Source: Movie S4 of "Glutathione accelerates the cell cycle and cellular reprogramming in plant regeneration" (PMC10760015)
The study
The authors injure the root tips of Arabidopsis seedlings by cutting or with a two-photon laser, follow regeneration by live imaging and single-cell RNA-seq, and test what the antioxidant GSH does in it.

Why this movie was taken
To follow GSH during the first half hour around an injury. Seedlings (7 days old) carry the PlaCCI cell cycle reporter: CDT1a-CFP (cyan, G1), HTR13-mCherry (red, S and early G2), CYCB1;1-YFP (yellow, late G2 to M). Blue CMAC, a GSH dye, is grey. Each of panels a and b shows a merge (left) and Blue CMAC alone (right). The legend does not define a and b; from the frames, a appears to be the unablated control and b the root ablated across its width just shootward of the quiescent centre. Confocal, one Z plane, about 3 min between frames. The clock starts at the first frame and runs to 00:31:10, apparently h:min:s (the legend says days:hr:min). No scale bar.

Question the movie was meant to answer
Does the Blue CMAC signal change after ablation compared with an uninjured root and, if so, when, where and in which cells?

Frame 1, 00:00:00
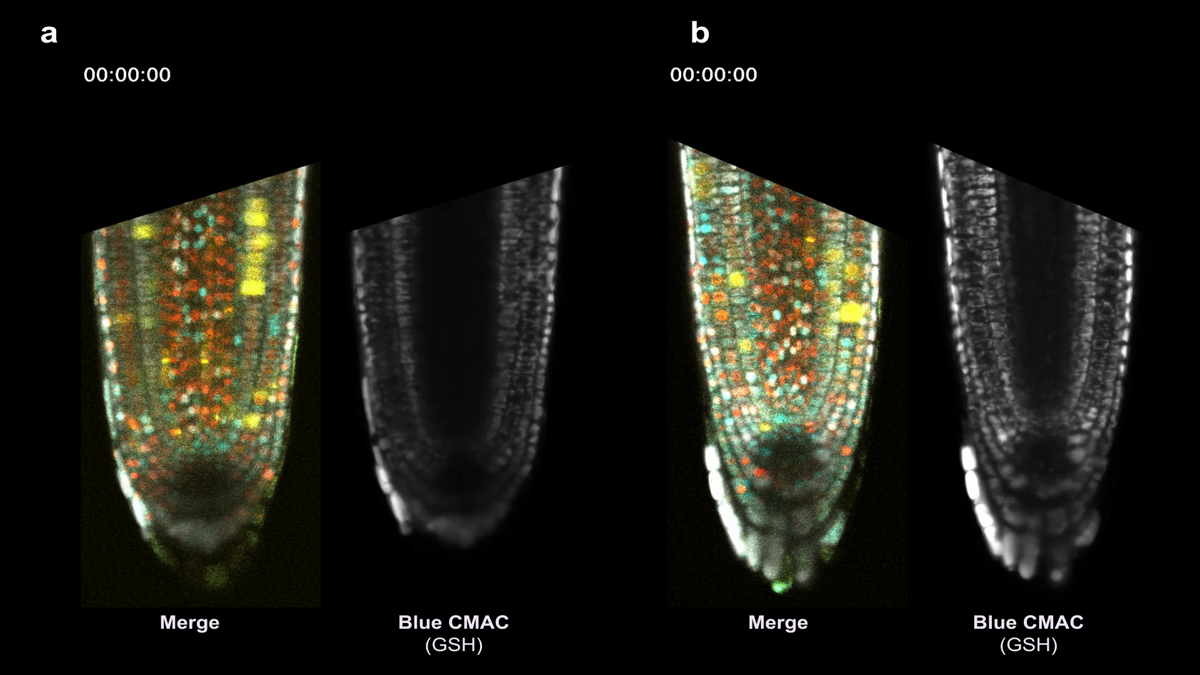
The root tip is a growth zone organised around a few slowly dividing quiescent centre (QC) cells. Surrounding stem cells feed files of epidermis, ground tissue (cortex and endodermis) and stele shootward, and root cap rootward. When the tip is lost, remaining cells can be respecified to rebuild it, and the experiment asks whether GSH shifts within minutes of such damage.

Both meristems are cycling asynchronously: CDT1a (G1) and HTR13 (S to early G2) nuclei are intermingled in the stele, while scattered cells outside it carry strong CYCB1;1, marking late G2 to M. In a, most of the brightest sit in one ground tissue file bordering the stele; in b, the brightest lies in a more outer file. Neither root shows an obvious lesion, so I read this as the baseline, though one plane could miss early damage.

Blue CMAC becomes fluorescent and trapped in cells as it conjugates with GSH, largely through glutathione S-transferases. It is strongest in the outermost epidermal and lateral root cap cells, moderate in the ground tissue, and weak in the stele and around the QC. That suggests a GSH-rich periphery, but poor dye entry, low transferase activity or light loss at depth could also dim the core. The root in b already stains more strongly than a, so each root is best compared with its own start.

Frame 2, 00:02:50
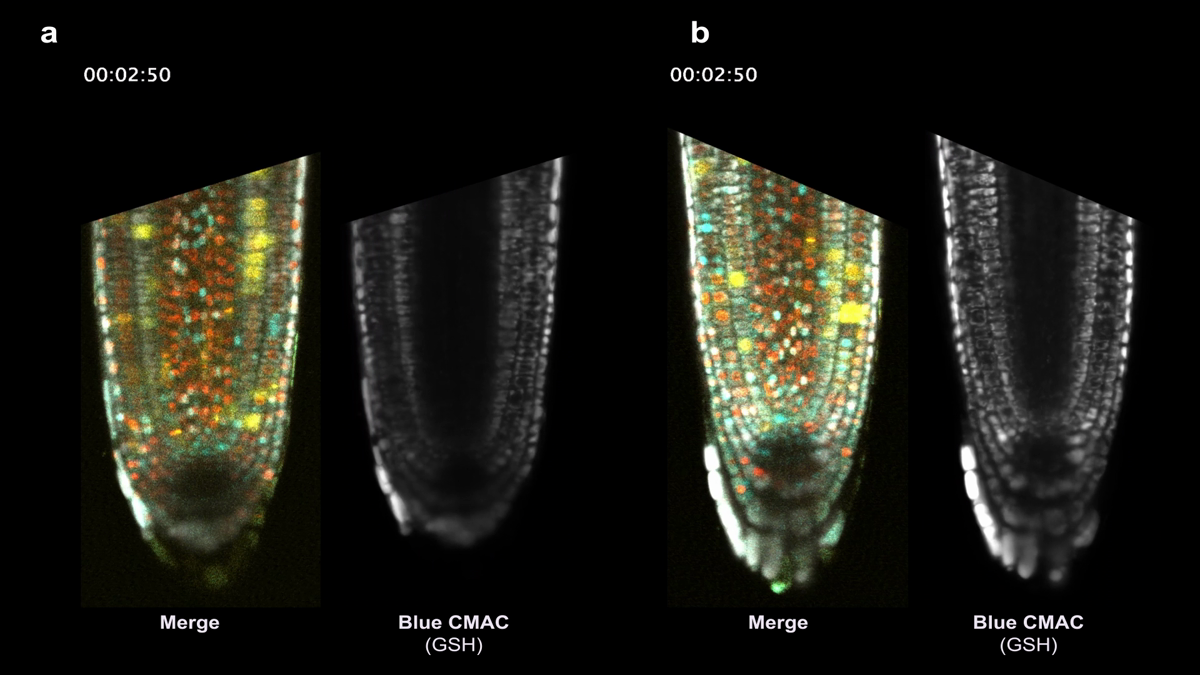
Neither root has mounted a visible GSH response yet. Blue CMAC keeps its baseline layout in both, strong in the epidermis and lateral root cap, moderate in the ground tissue and weak in the stele and around the QC. No cells have clearly collapsed in b, and its dark zone near the QC was already there at the start, so this still looks like the pre-injury state. Average signal rises by only about 3 to 4% in each root and the stele is flat, so dye loading is slow and could not by itself imitate a large response within three minutes.

The cell cycle goes on. In a, two cells in the ground tissue file bordering the stele, both among the brightest for CYCB1;1, have lost about half their signal, while the cells between them hold theirs. Known APC/C-driven cyclin B destruction at anaphase would cause such cell-by-cell loss, but no daughters are resolved and a small focus shift could contribute. In b, the strongest CYCB1;1 cell persists.

More shootward tissue enters view at the same pace in both roots, probably because elongation pushes the tips forward, although stage drift could do the same.

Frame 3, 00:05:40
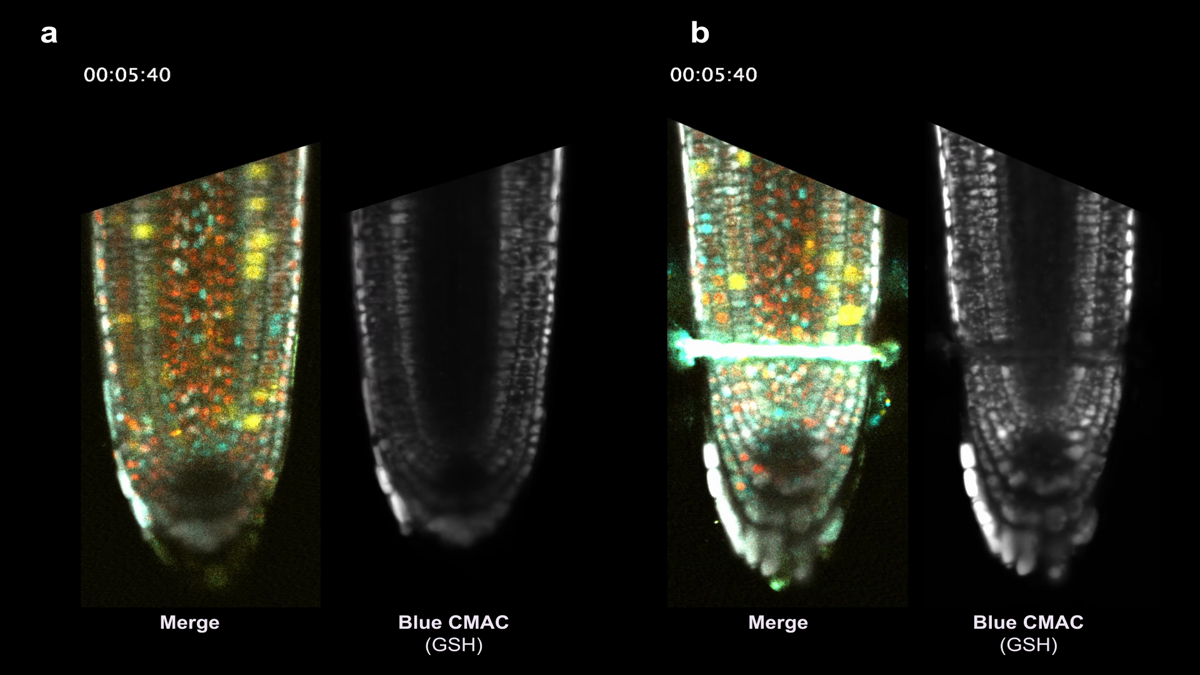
The root in b has now been ablated and already shows a Blue CMAC response, so both fall between 00:02:50 and 00:05:40 and the earlier frames serve as its baseline. The laser has destroyed a thin band of cells across the epidermis, ground tissue and stele, several cell tiers shootward of the dark zone near the QC. Debris extends beyond both flanks. The band saturates the merge yet is dark for Blue CMAC, so its glow is probably autofluorescence from burnt walls and contents, while ruptured cells have lost their dye or had it bleached.

Between cut and QC, Blue CMAC in the stele is about 1.6 times its starting level and the ground tissue is up by roughly a quarter. The stele just shootward of the band has risen too, by about a third. In a, the stele is flat and the ground tissue only a few per cent up, so gradual dye loading cannot explain the step. Early GSH redistribution, conjugation in stressed cells or dye released from broken cells could. Stele nuclei on both sides of the cut differ from those seen before, showing that the injury has moved the tissue within the optical section, and this weakens a strict before-and-after comparison.

The root is slightly narrower beside the cut, probably through turgor loss. The strongest CYCB1;1 cell survives just shootward of the band.

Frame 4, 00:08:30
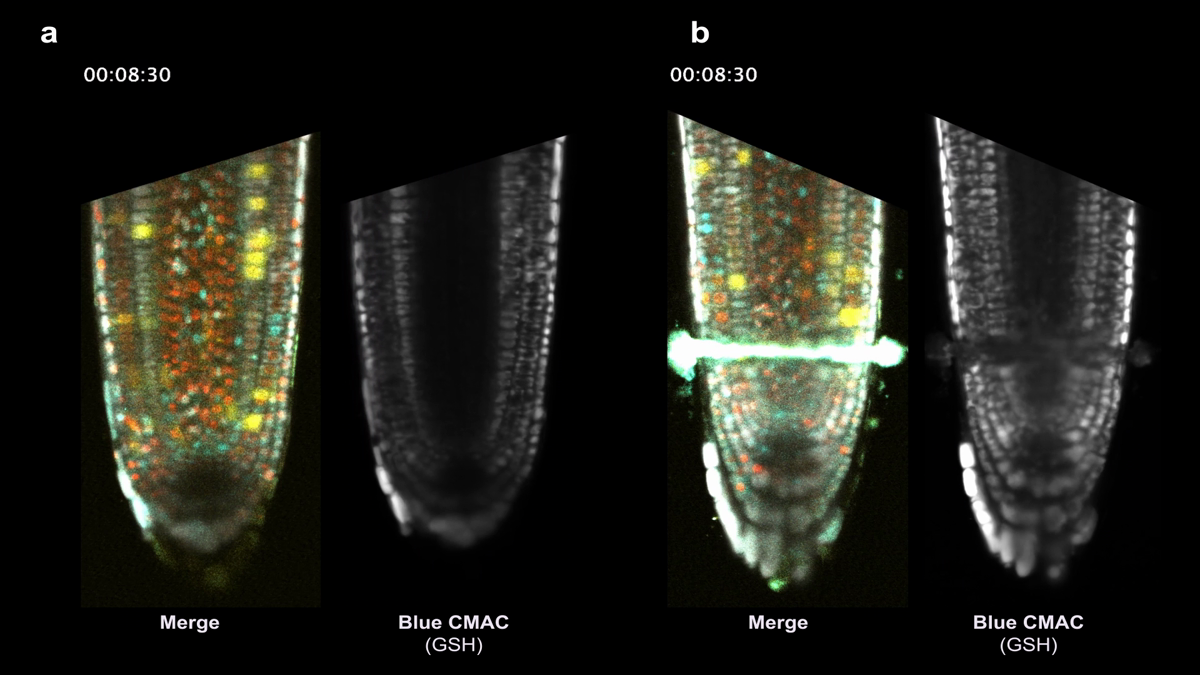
The Blue CMAC haze now reaches beyond the isolated tip and lies on both sides of the cut. The stele between cut and QC edges up to about 1.7 times its start, the dark zone near the QC and the columella below it rise to a similar degree, and the stele just shootward of the band doubles, with a weaker gain further shootward. The stele of a is up by only a few per cent. Such a two-sided haze, densest at the burn, is what dye or GSH conjugate leaking from ruptured cells would give, although movement inward from the ground tissue through plasmodesmata could add to it.

Some of the spread is probably optical, because cell outlines and stele nuclei have blurred on both sides of the cut while HTR13 nuclei flanking the QC stay sharp. Ground tissue cells in the blurred region keep their dye, so the tissue near the wound has more likely moved out of the plane than lost its membranes, though damaged cells cannot be excluded. The faded nuclei therefore say nothing about cell cycle progression.

Material has accumulated at both ends of the wound, probably sap and debris expelled by turgor. The strong CYCB1;1 cell beside the cut persists, suggesting that its nucleus or cytoplasm has not ruptured.

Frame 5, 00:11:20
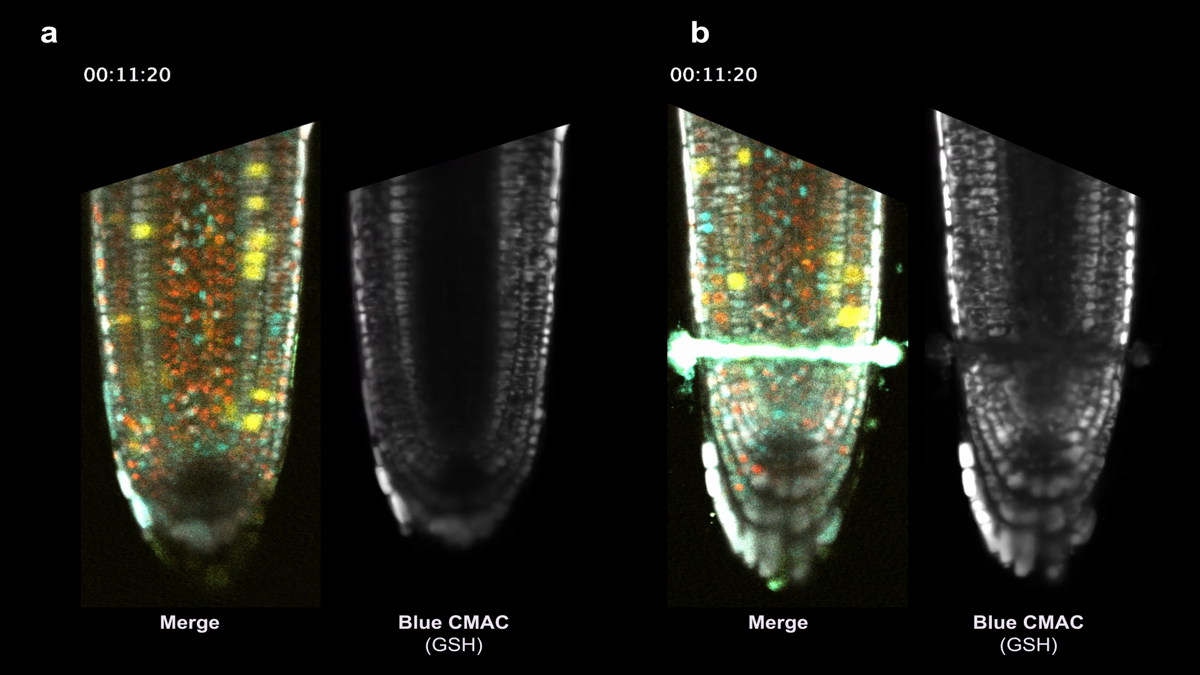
The two sides of the wound are starting to behave differently. The Blue CMAC haze between cut and QC persists at about 1.6 times its start, and the dark zone near the QC also stays raised, whereas the haze over the band and in the stele just shootward of it is already fading, from about double to roughly 1.6 times. The stele of a is only about 5% up. A clearing haze beside the burn suggests that part of the first rise was released dye spreading or washing away, while the isolated tip keeps its share. That fits uptake or conjugation in cells that are still intact, but leaked dye trapped in the cut-off tip remains possible.

Stele nuclei on both sides of the cut are distinct again. CDT1a and HTR13 nuclei stand out just shootward of the band, and several have reappeared just rootward of it. Those in the isolated tip match the layout seen just after ablation, so these cells kept their nuclear reporters. Shootward of the cut, the nuclei now in view largely belong to a different layer, so they cannot show which cells survived.

Several CYCB1;1 cells near the cut persist. One inner-file cell looks brighter, but with focus changing this is not clear evidence of G2 progression.

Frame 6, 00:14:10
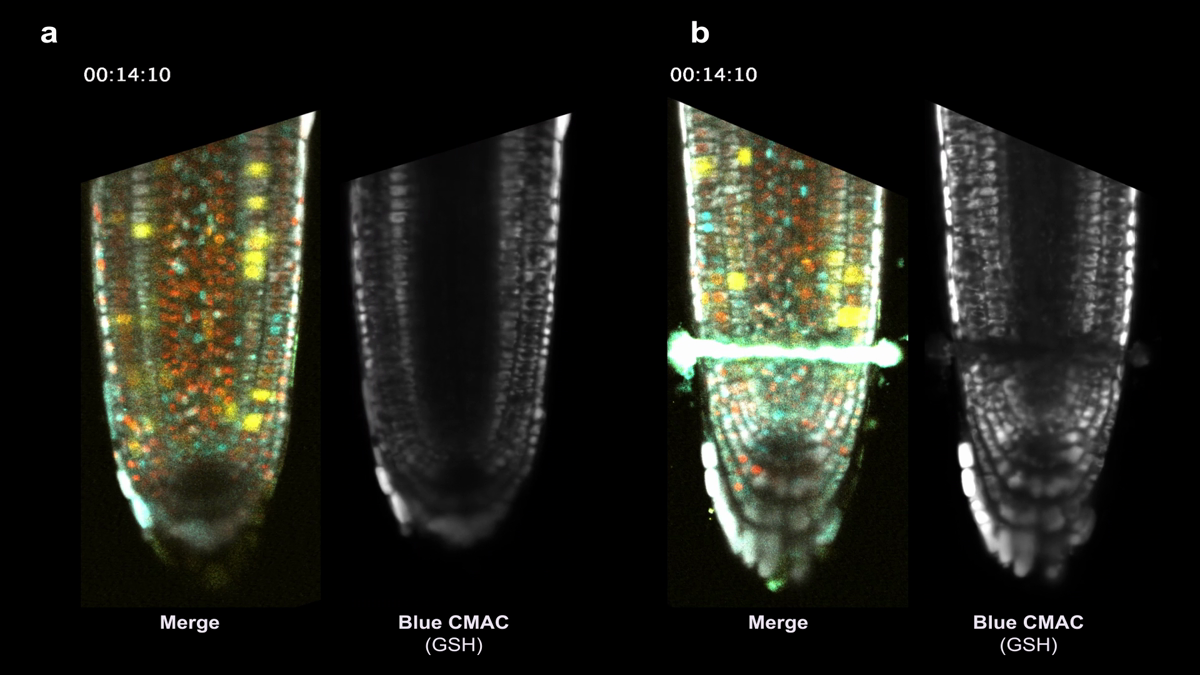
The tissue stranded between the cut and the QC is holding its raised Blue CMAC signal, and its ground tissue now stands out more than its stele. The files curving around the QC resolve into discrete bright cells, while the stele between them keeps its diffuse haze. Dye kept inside separate cells argues that these ground tissue cells still have working membranes and a conjugated GSH pool. Their sharper contrast is mostly better focus, because their average signal has hardly changed and nuclei just rootward of the band have sharpened too.

The response is becoming lopsided: the haze in the stele just shootward of the band has fallen to about a third above its start, while the isolated tip stays near 1.6 times. In a, Blue CMAC is only drifting up, by about 5 to 15% in most tissues. Leakage to both sides followed by clearance on one would give this pattern, as would retention or local conjugation in the isolated tip, so the asymmetry alone does not tell them apart.

The established CYCB1;1 cells persist in both roots. In a, a cell at the edge of the stele near the QC is gaining CYCB1;1, as expected for progression through G2 in an uninjured meristem, although movement into focus could contribute.

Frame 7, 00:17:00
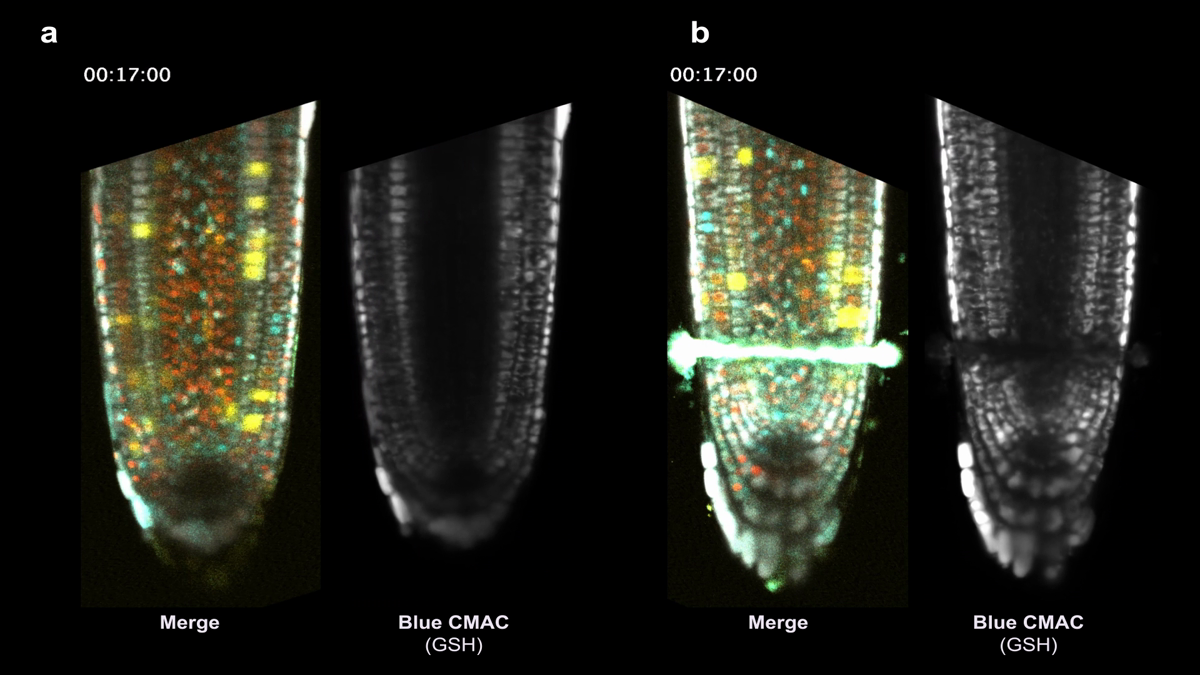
The isolated tip is keeping its raised Blue CMAC signal, and the innermost ground tissue files, nearest the stele, now form a clearer bright cup around the region above the QC. Part of that gain is probably focus, because CDT1a and HTR13 nuclei just rootward of the cut have also sharpened, so I would not call it a second rise. Those distinct nuclei do show that many cells within a few tiers of the burn remain structurally intact, although this does not prove they will survive.

The wound edge also looks stable. Epidermal cells just shootward of the cut stay bright almost up to the band, so they are not visibly losing dye, and the dark zone is not widening. The haze just shootward of the band has stopped falling quickly, at about 1.3 times its start, against about 1.1 in the stele of a. The response therefore looks like a sustained shift in the GSH-conjugate pattern of the tip rather than continuing leakage, though conjugation, transport and trapped early leakage cannot be separated.

Beside the wound, a cell in an outer file just rootward of the cut is becoming visible for CYCB1;1, while its neighbours are not. It could be entering late G2 or responding to DNA damage, or be moving into focus. A stele-edge cell near the QC of a is gaining CYCB1;1 too, so such gains are not specific to injury.

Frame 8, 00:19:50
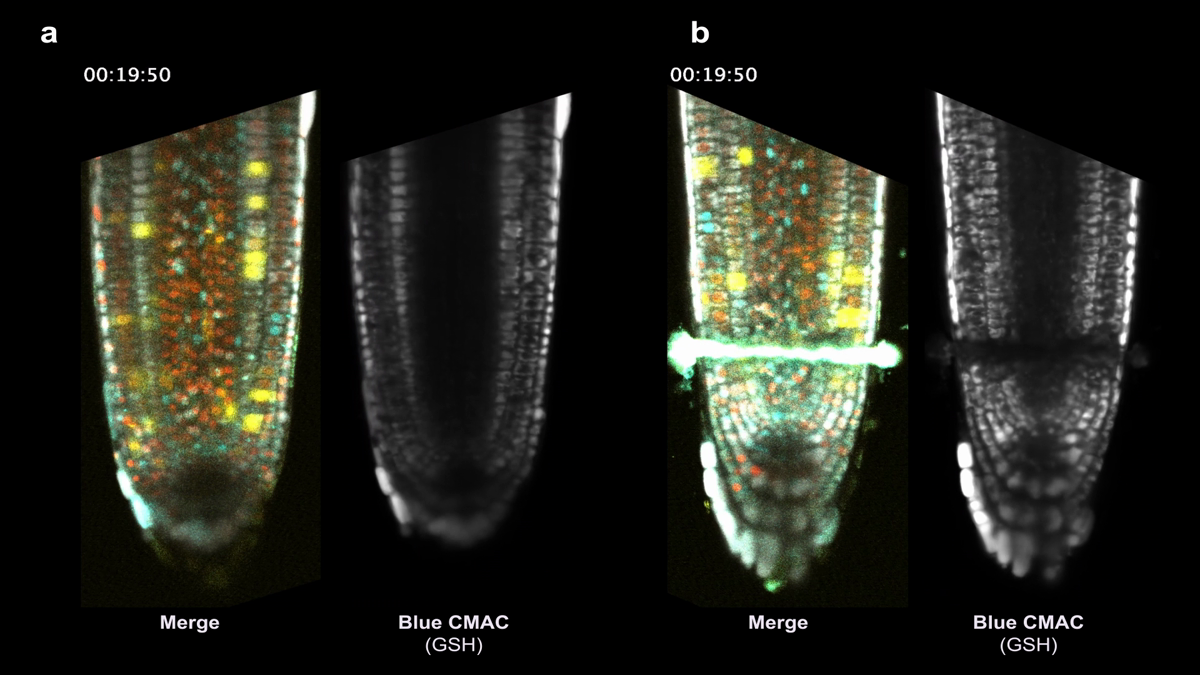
The injured root is sustaining its GSH response rather than extending it. Blue CMAC stays raised in the ground tissue cup and the stele between cut and QC, with no clear new gain or spread, while the haze just shootward of the band continues to clear towards its starting level. In a, slow dye loading has raised the stele by about 10% and the ground tissue by roughly 5 to 25%, still well short of the roughly 1.6-fold rise in the isolated stele. Roughly a quarter of an hour after ablation, cells in the isolated tip still hold dye and distinct nuclei, which fits a new steady distribution better than progressive leakage.

The cell cycle moves on in a: a CYCB1;1 cell next to the brightest pair in the ground tissue file bordering the stele has dimmed while its neighbours hold steady. A loss confined to one cell argues against bleaching and fits cyclin B destruction at mitotic exit, though no daughters are resolved and a small focus shift is possible. The main CYCB1;1 cells in b persist, including those shootward of the cut, and the outer-file cell just rootward of it keeps gaining signal. Most in a persist too, so this is not evidence of an injury-induced G2 or M delay.

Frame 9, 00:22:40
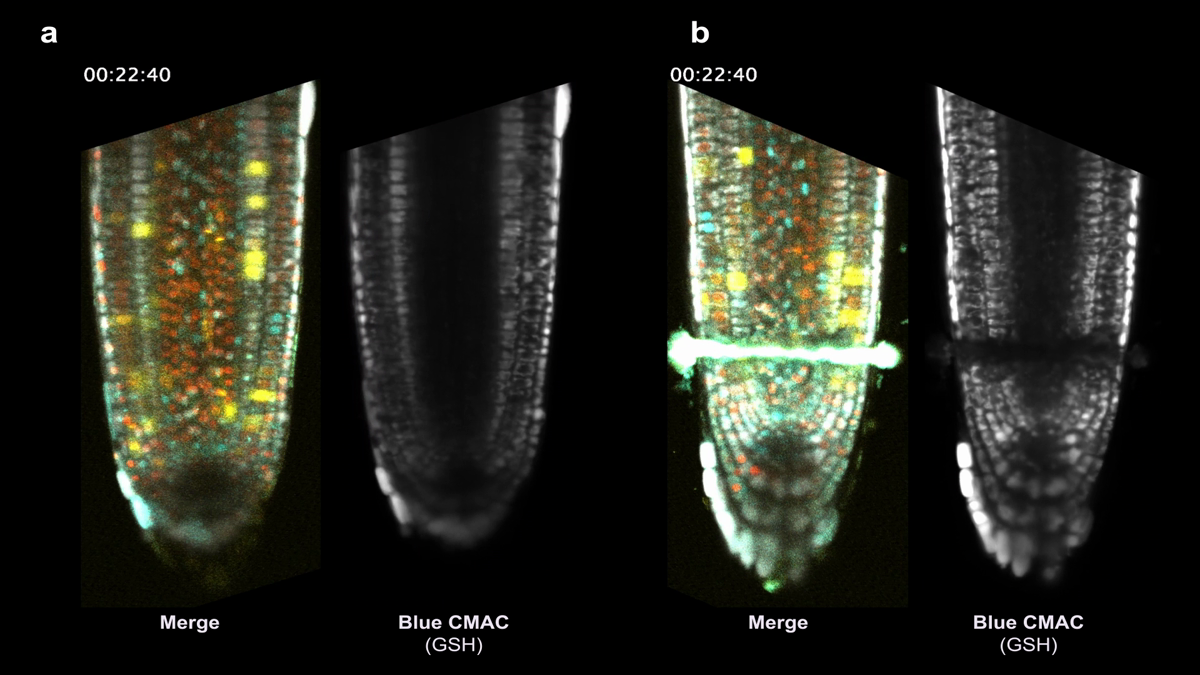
Cells in both roots now appear to be leaving mitosis, so the injury has not stopped the cell cycle throughout the meristem. In a, the more rootward of two CYCB1;1-bright neighbours near the QC has lost over half of its signal, while the other stays bright. In b, a strong CYCB1;1 cell in an outer file, well shootward of the cut, has also faded, while a bright cell in a nearby inner file persists. Such cell-by-cell loss within about three minutes fits APC/C-driven cyclin B destruction at anaphase better than bleaching, although no daughters are resolved and a local focus shift remains possible.

Other cells are moving the opposite way. CYCB1;1 continues to build in the outer-file cell just rootward of the cut and in the stele-edge cell near the QC of a, which would fit approach to mitosis. Shootward of the cut, the two bright outer-file cells are still labelled, but the one nearer the wound looks smaller than before.

The GSH response holds its plateau. Blue CMAC remains raised in the ground tissue cup and, more diffusely, in the stele between cut and QC, without further spread. The stele just shootward of the cut is back to within about 20% of its start, close to the drift seen in a.

